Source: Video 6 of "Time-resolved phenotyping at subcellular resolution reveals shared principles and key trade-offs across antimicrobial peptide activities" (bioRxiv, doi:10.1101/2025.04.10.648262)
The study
The authors film Escherichia coli exposed to natural antimicrobial peptides and synthetic mimics, at low density, at high density and in biofilms, to compare how the compounds act.

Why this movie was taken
It is a high-density test. E. coli (MG1655-derived strain CJW7753) fill a wide dead-end microfluidic trench, open at the top to a channel with constantly flowing medium. The peptide PR-39 (2X MIC, according to the text) is added to that medium, so it enters from the top; the '+ PR-39' label marks treatment, and the dotted line at about 45 min presumably marks its addition. Panels, left to right: phase contrast; RplA-GFP (ribosomes, green); HupA-mCherry (DNA, intensity colour map); positions of tracked cells coloured by growth rate (blue lowest, through black and brown, to pink highest); kymograph of cell position along the trench against time, same colours. One frame per min, clock in h:min, 00:00 to 03:16, 37°C. Scale bar length not stated.

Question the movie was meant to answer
How does growth of cells at different depths in a dense population change, if at all, after PR-39 is supplied from one end?

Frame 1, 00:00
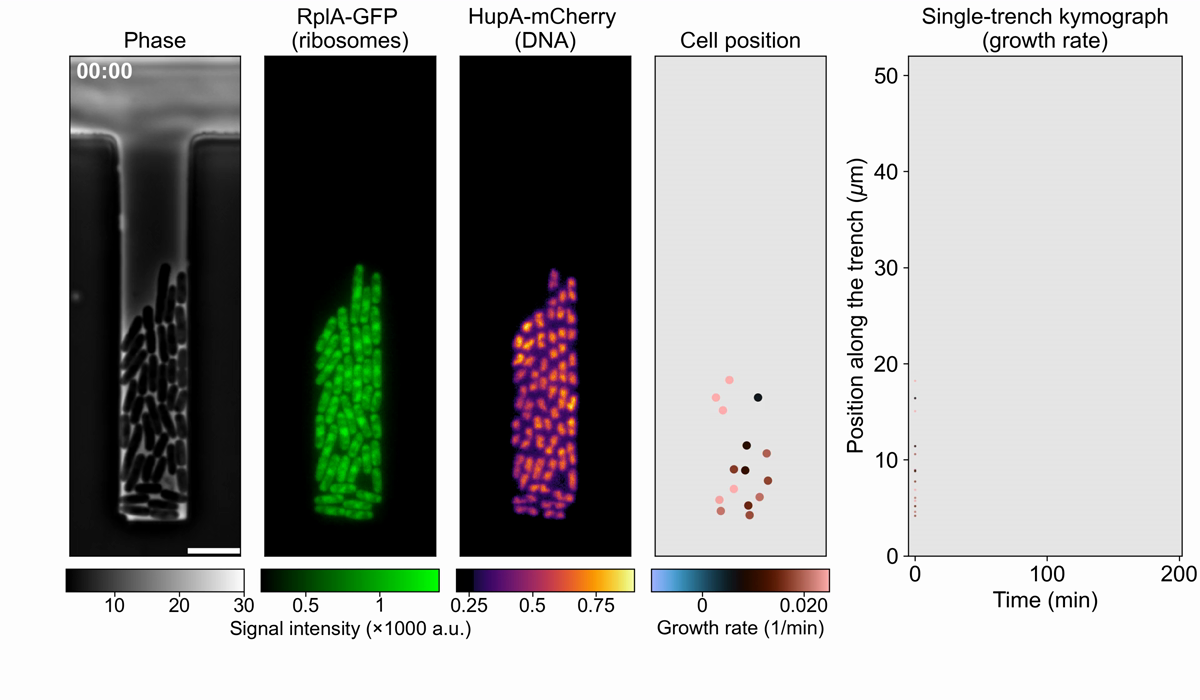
The trench holds a growing E. coli population that feeds by diffusion from the flowing channel at its open end. Each rod imports nutrients, makes protein on its ribosomes, elongates and divides, and because the closed end blocks escape, growth should push the pack toward the mouth. Any peptide must take that same route inward, past the outermost cells.

In other work, proline-rich peptides such as PR-39 mainly cross the inner membrane through the SbmA transporter and block translation at the ribosome, often without immediate lysis. The experiment therefore asks whether all depths slow together, or whether outer cells take up enough peptide to spare those behind them.

At this untreated start the cells look healthy. They are uniformly phase-dark, as intact, dense cytoplasm should be, and occupy about the lower half of the trench, mostly aligned with its walls but lying crosswise at the closed end. HupA-mCherry marks compact nucleoids, often two per cell, consistent with ongoing chromosome segregation, while RplA-GFP fills the cytoplasm and is weaker over many nucleoids. The tracked cells all have positive growth rates, typically near 0.02 per minute, a doubling in about 35 minutes; about a third read at the top of the scale, near 0.025 per minute, or 28 minutes. Only a subset is tracked, none at the leading edge, so no depth trend can be read yet.

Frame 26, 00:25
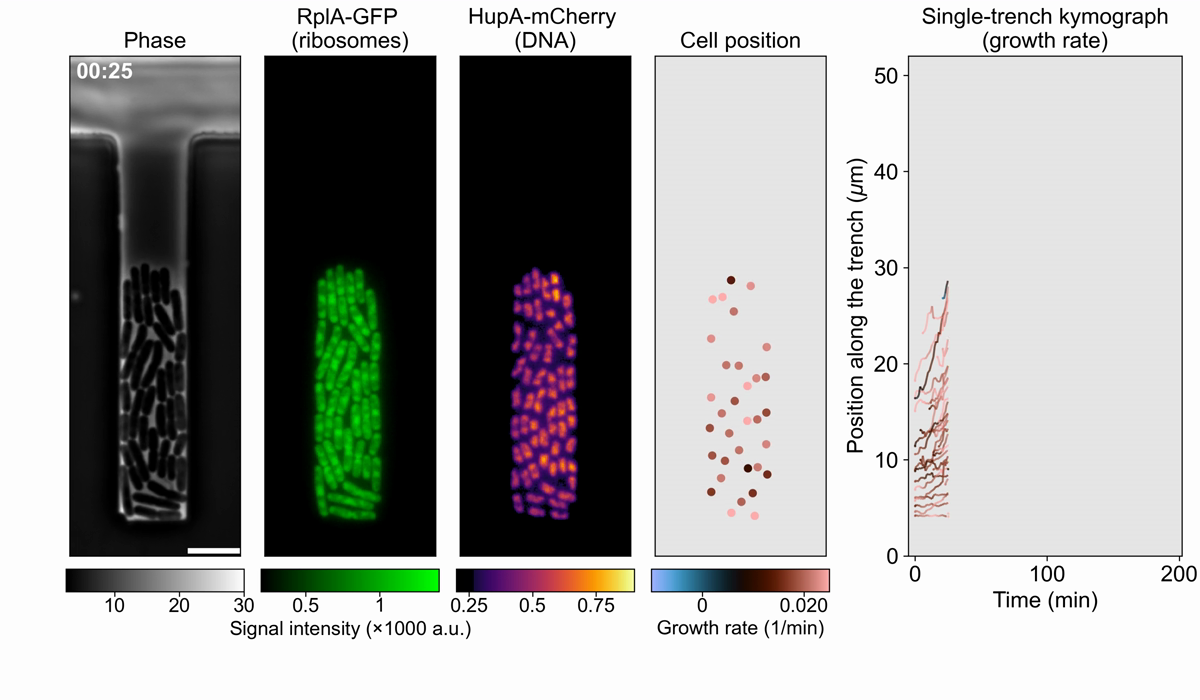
The untreated population is growing throughout the trench, and each cell's elongation adds to the push on those ahead of it. Cells at the closed end therefore hardly move, while tracks become steeper toward the mouth: one starting near 16 µm reaches about 28 µm. That cell's own growth rate reads low for much of the way, so its neighbours are probably carrying it outward.

The leading edge nevertheless stays near 28-32 µm, because outer cells leave. By 00:04 the protruding cells at the front are gone, and at 00:12 a rod lies detached beyond the pack before disappearing. Weak flow reaching into the trench probably removes loosened cells, balancing new growth.

Tracked cells now span the pack and grow at about 0.02 per minute at every depth, the few outermost ones slightly faster. That faint tilt fits the best-fed cells lying nearest the mouth, but enough nutrient still reaches the closed end for near-full growth there. One brief negative reading near the front may be a tracking or division artefact. Compact HupA-marked nucleoids and RplA-filled cytoplasm persist, giving a healthy baseline.

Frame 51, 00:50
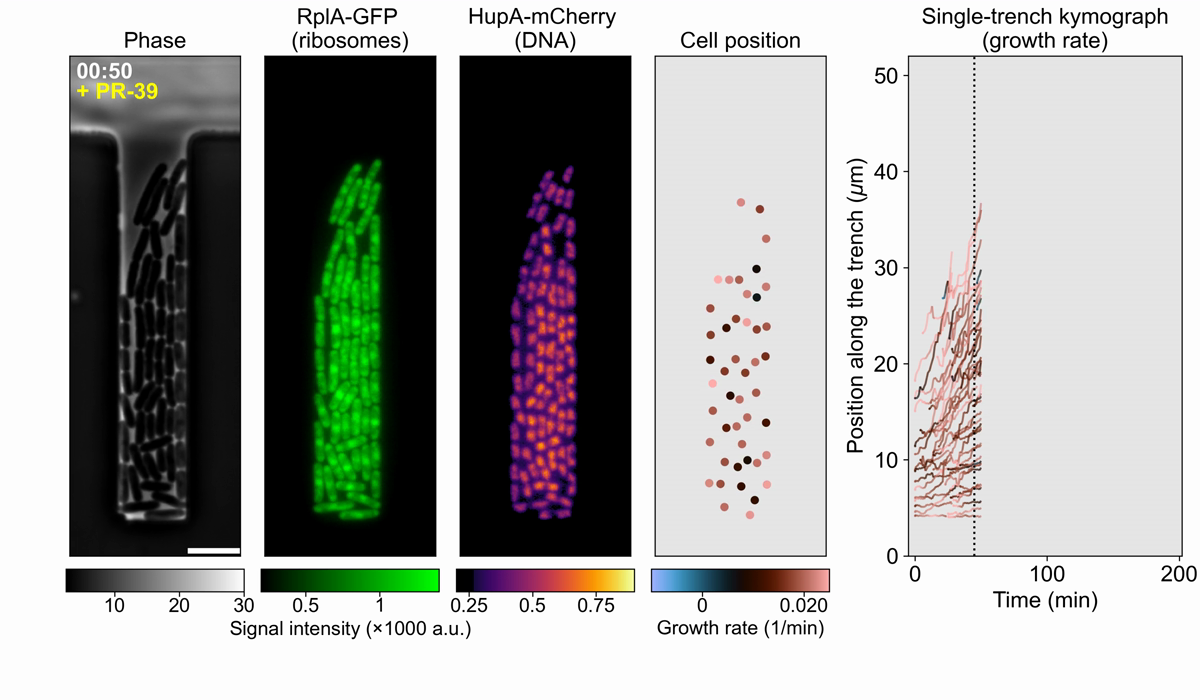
The population is still expanding, and the first few minutes of PR-39 have not visibly slowed it. Growth now outpaces loss at the front, so the balance I described earlier was temporary: the leading edge advances from about 30 to 41 µm, almost to the mouth, including about 3 µm between 00:46 and 00:50, after treatment began. Collective pushing also lines up most rods into files along the trench, while those at the closed end remain disordered.

Tracked growth rates still centre on about 0.02 per minute at all depths. The outermost cells are growing at full rate, and the slowest readings, about 0.005-0.01 per minute, are scattered, as they were before treatment. Compact HupA-marked nucleoids and phase-dark, RplA-filled cytoplasm show no sign of lysis or DNA reorganisation.

A small peptide could diffuse this distance within minutes, so the lag probably reflects medium exchange, binding and uptake by cells, and the time needed for blocked translation to slow elongation. The outer cells, now closest to the supply, should meet it first.

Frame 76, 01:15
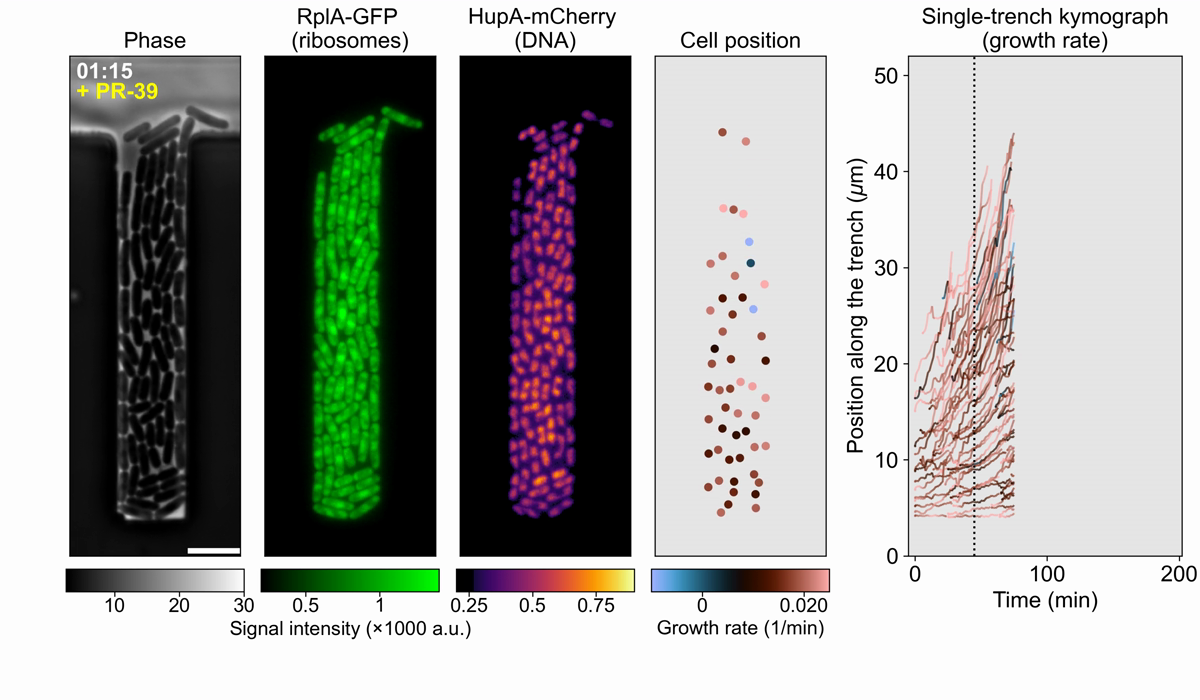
About 30 minutes into treatment, the population is still growing and has filled the trench to its mouth. Tracks rise most steeply there, at roughly 0.5-0.7 µm per minute, as expected when growth along the whole column adds up, so PR-39 has not broadly stopped elongation.

Cells pushed into the channel bend with the flow and are lost: a chain trails out at 00:54 and is gone by 00:58, new cells reach the mouth by 01:07, and rods now lie across it. This turnover probably shortens each outer cell's exposure and may carry bound peptide away.

The clearest slow or negative readings come from three cells at about 26-33 µm, behind two outermost tracked cells that still grow. Similar readings appeared briefly elsewhere, so these could be early inhibition or tracking errors, not yet an inward-moving front. HupA-marked nucleoids look somewhat brighter near the mouth, possibly early compaction or simply crowding; phase-dark, RplA-filled cells argue against lysis.

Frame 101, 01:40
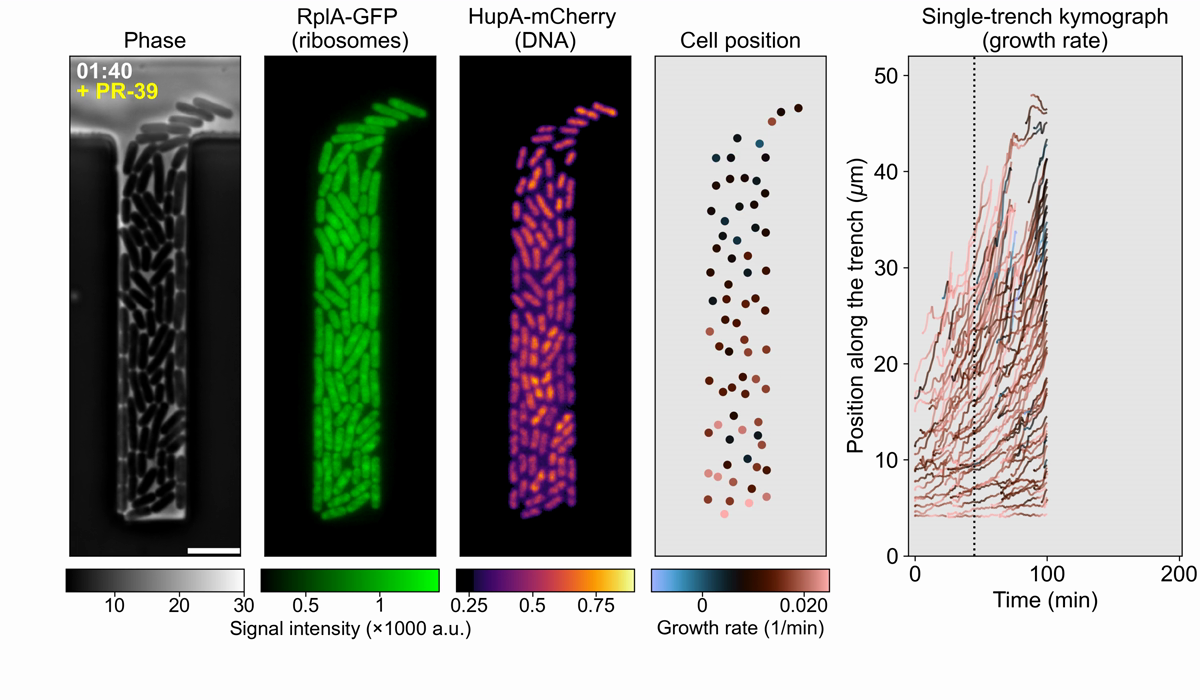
PR-39 now appears to be taking hold from the mouth inward. Just before 01:18 the flow tears off the front of the pack, cutting its edge to about 34-35 µm and stranding a few rods in the channel. These directly exposed cells slow first, several falling from about 0.02 per minute at 01:18 to 0.005-0.01 by 01:30. Deeper growth refills the trench by 01:36, but the cells near the mouth slow as they travel: at 01:40 those beyond about 28 µm read 0.007-0.008 per minute, some 40% of their earlier rate, while the closed end still grows at about 0.019. Uptake and binding by outer cells probably delay peptide reaching those behind.

Inside the slowing cells, the ribosome and DNA territories merge. The banded RplA pattern smooths first in the stranded and foremost cells, by about 01:30, then behind them, and HupA-marked nucleoids lengthen. In other work, related peptides arrest ribosomes at start codons [PMC13233979], and after rifampicin, loss of polysomes frees ribosomal subunits to mix into an expanding nucleoid [PMC4488752]; running off the mRNA here probably does the same. Cells remain intact, without visible lysis.

The slow cells and brighter nucleoids I flagged at 01:15 did not start a lasting front; growth there was mostly positive again by 01:23.

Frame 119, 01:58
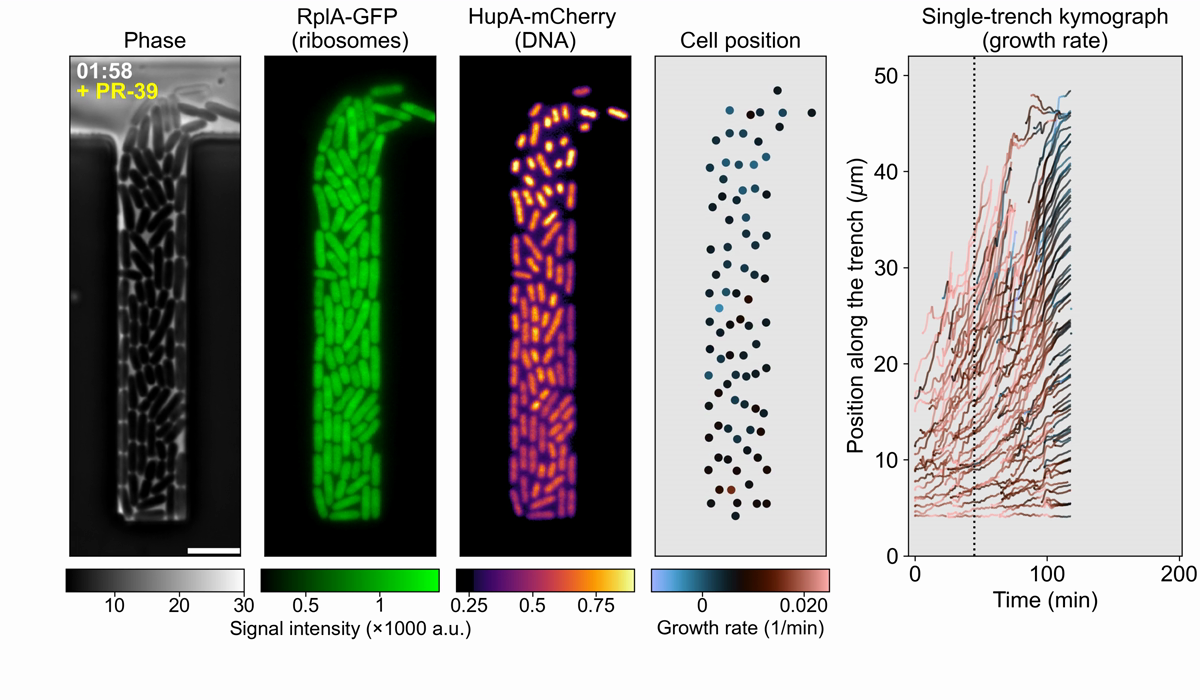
Growth has now fallen sharply at every depth, but it has not stopped: the outer cells delayed PR-39's effect on those behind without preventing it. Growth drops below half its untreated rate at about 01:35-01:41 in the outer pack and only at about 01:50-01:53 near the closed end. By 01:58 deep cells still read about 0.007 per minute, a doubling time near 100 minutes, and outer ones about 0.002-0.005. Starvation would probably strike the closed end first, so inward peptide spread fits better. With less growth to drive crowd flow, tracks flatten and the same cells linger at the mouth, prolonging their exposure.

Nucleoid expansion has followed the slowing inward. In the deepest cells, paired HupA-marked nucleoids merge into single rods, lengthening from about 1.5 to 2.7 µm, and RplA becomes smooth along the cell: the ribosome-DNA mixing seen farther out at 01:40.

Near the mouth this state is already giving way to its opposite. From about 01:46 nucleoids there shorten and brighten, and by 01:58 they are intensely compact beyond roughly 35 µm. In other work, blocking translation compacts nucleoids, probably partly by releasing membrane-tethered DNA [PMC4488752]. Cells protruding into the channel retain RplA, arguing against complete lysis; their paler phase contrast is optical, since untreated rods in the channel looked equally pale.

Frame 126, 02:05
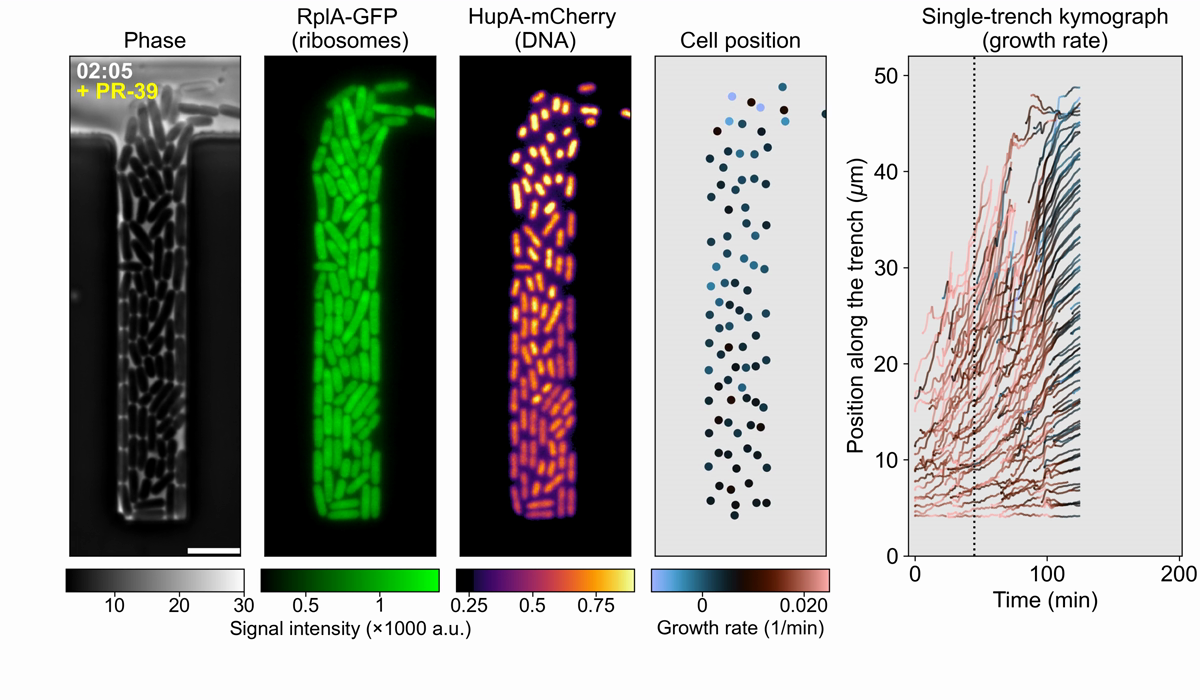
PR-39's grip keeps tightening on cells that are still growing slowly. Between 01:58 and 02:05 median growth falls from about 0.007 to 0.006 per minute near the closed end and to about 0.001-0.003 beyond 28 µm, so the mouth-to-depth order persists. This residual elongation probably drives the remaining outward creep, now around 0.15 µm per minute in the outer pack.

The nucleoids now fall into two states. Near the mouth, uniformly intense, short HupA-marked nucleoids still reach only to about 35-36 µm, with bright and longer ones mixed together just behind, so any inward movement of this compaction is slight over seven minutes. Near the closed end, nucleoids remain long, dim rods overlapping smooth RplA. Compaction thus comes tens of minutes after slowing, which suggests that each cell must stay translation-blocked for some time before its DNA condenses, although a higher peptide dose could also be required.

Readings among the bent, overlapping cells at the mouth scatter from clearly negative to clearly positive, so they show tracking noise rather than shrinkage. These cells still hold RplA, so lysis remains unsupported. One protruding cell keeps a dimmer nucleoid than its neighbours, so responses at similar exposure are not uniform.

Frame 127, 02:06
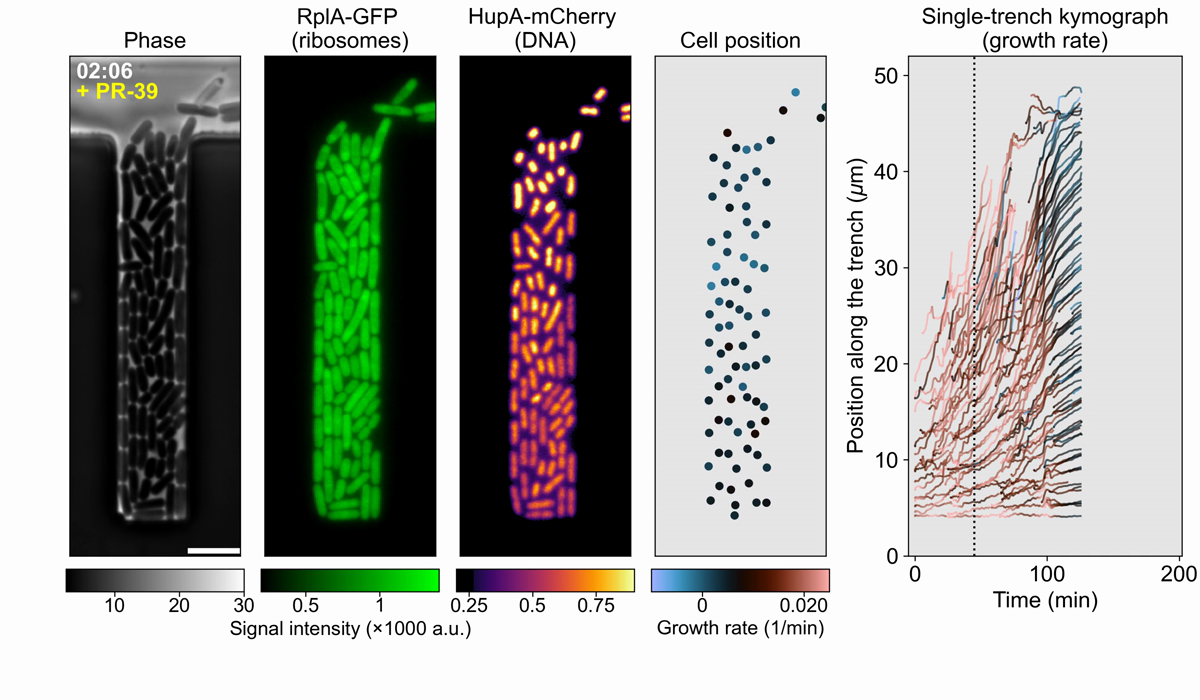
The flow has stripped off much of the cluster protruding from the trench, so within one minute the main pack's edge falls from about 48-49 to 44 µm. This looks like mechanical detachment rather than killing by lysis: cells outside the mouth remain whole rods with RplA and compact HupA-marked nucleoids, while those deeper in the trench stay in place.

Earlier washouts were refilled by growth. Now the median tracked cell grows at about 0.003 per minute, roughly a seventh of the untreated rate, with the deep cells still slightly ahead, so the gap should refill slowly, if at all. Losing these cells probably removes some bound PR-39 and brings the next layer closer to fresh peptide, but that layer had already nearly stopped growing and its nucleoids were already condensed, so this loss cannot explain its state.

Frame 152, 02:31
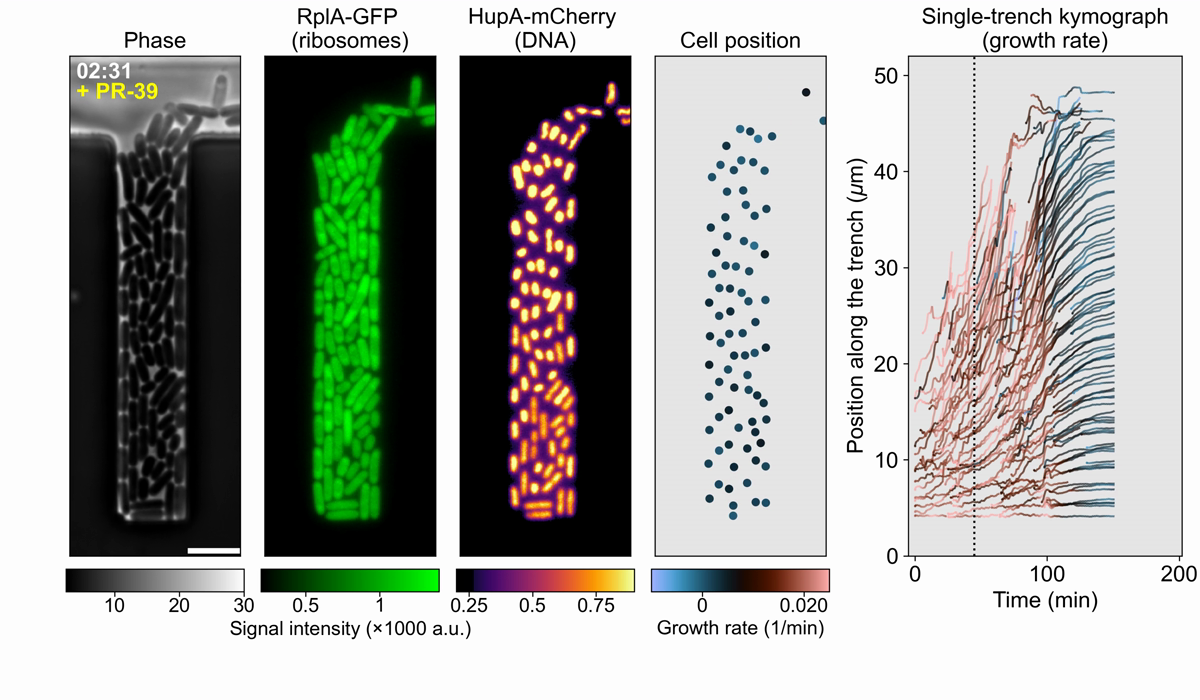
Nucleoid compaction has now clearly moved inward through a population that is almost motionless. Short, intensely bright HupA-marked nucleoids extended to about 35-36 µm at 02:06 and now reach roughly 20 µm. Tracks flatten to a few hundredths of a micrometre per minute, so cells farther in are condensing their DNA where they lie. As their nucleoids shrink, RplA and HupA part again: ribosomes that had mixed with the expanded DNA now lie outside it.

The lag between slowing and compaction seems somewhat longer with depth, roughly 25-30 minutes in much of the outer pack. At the closed end growth halved at about 01:52, yet many nucleoids there are still long rods after nearly 40 minutes. That could mean compaction needs more accumulated peptide than slowing does, probably because outer cells still bind or import it. Brightness alone misleads here: the HupA signal of these long, deep nucleoids has also risen, by about a third, before they shortened much, so maturing mCherry in undiluted cells probably contributes.

Growth is now close to zero everywhere, with a last trace, about 0.002 per minute, in the deeper cells, and the pack has crept outward by only 1-2 µm since the 02:06 loss. Cells throughout retain RplA, so arrest without widespread lysis remains the best reading.

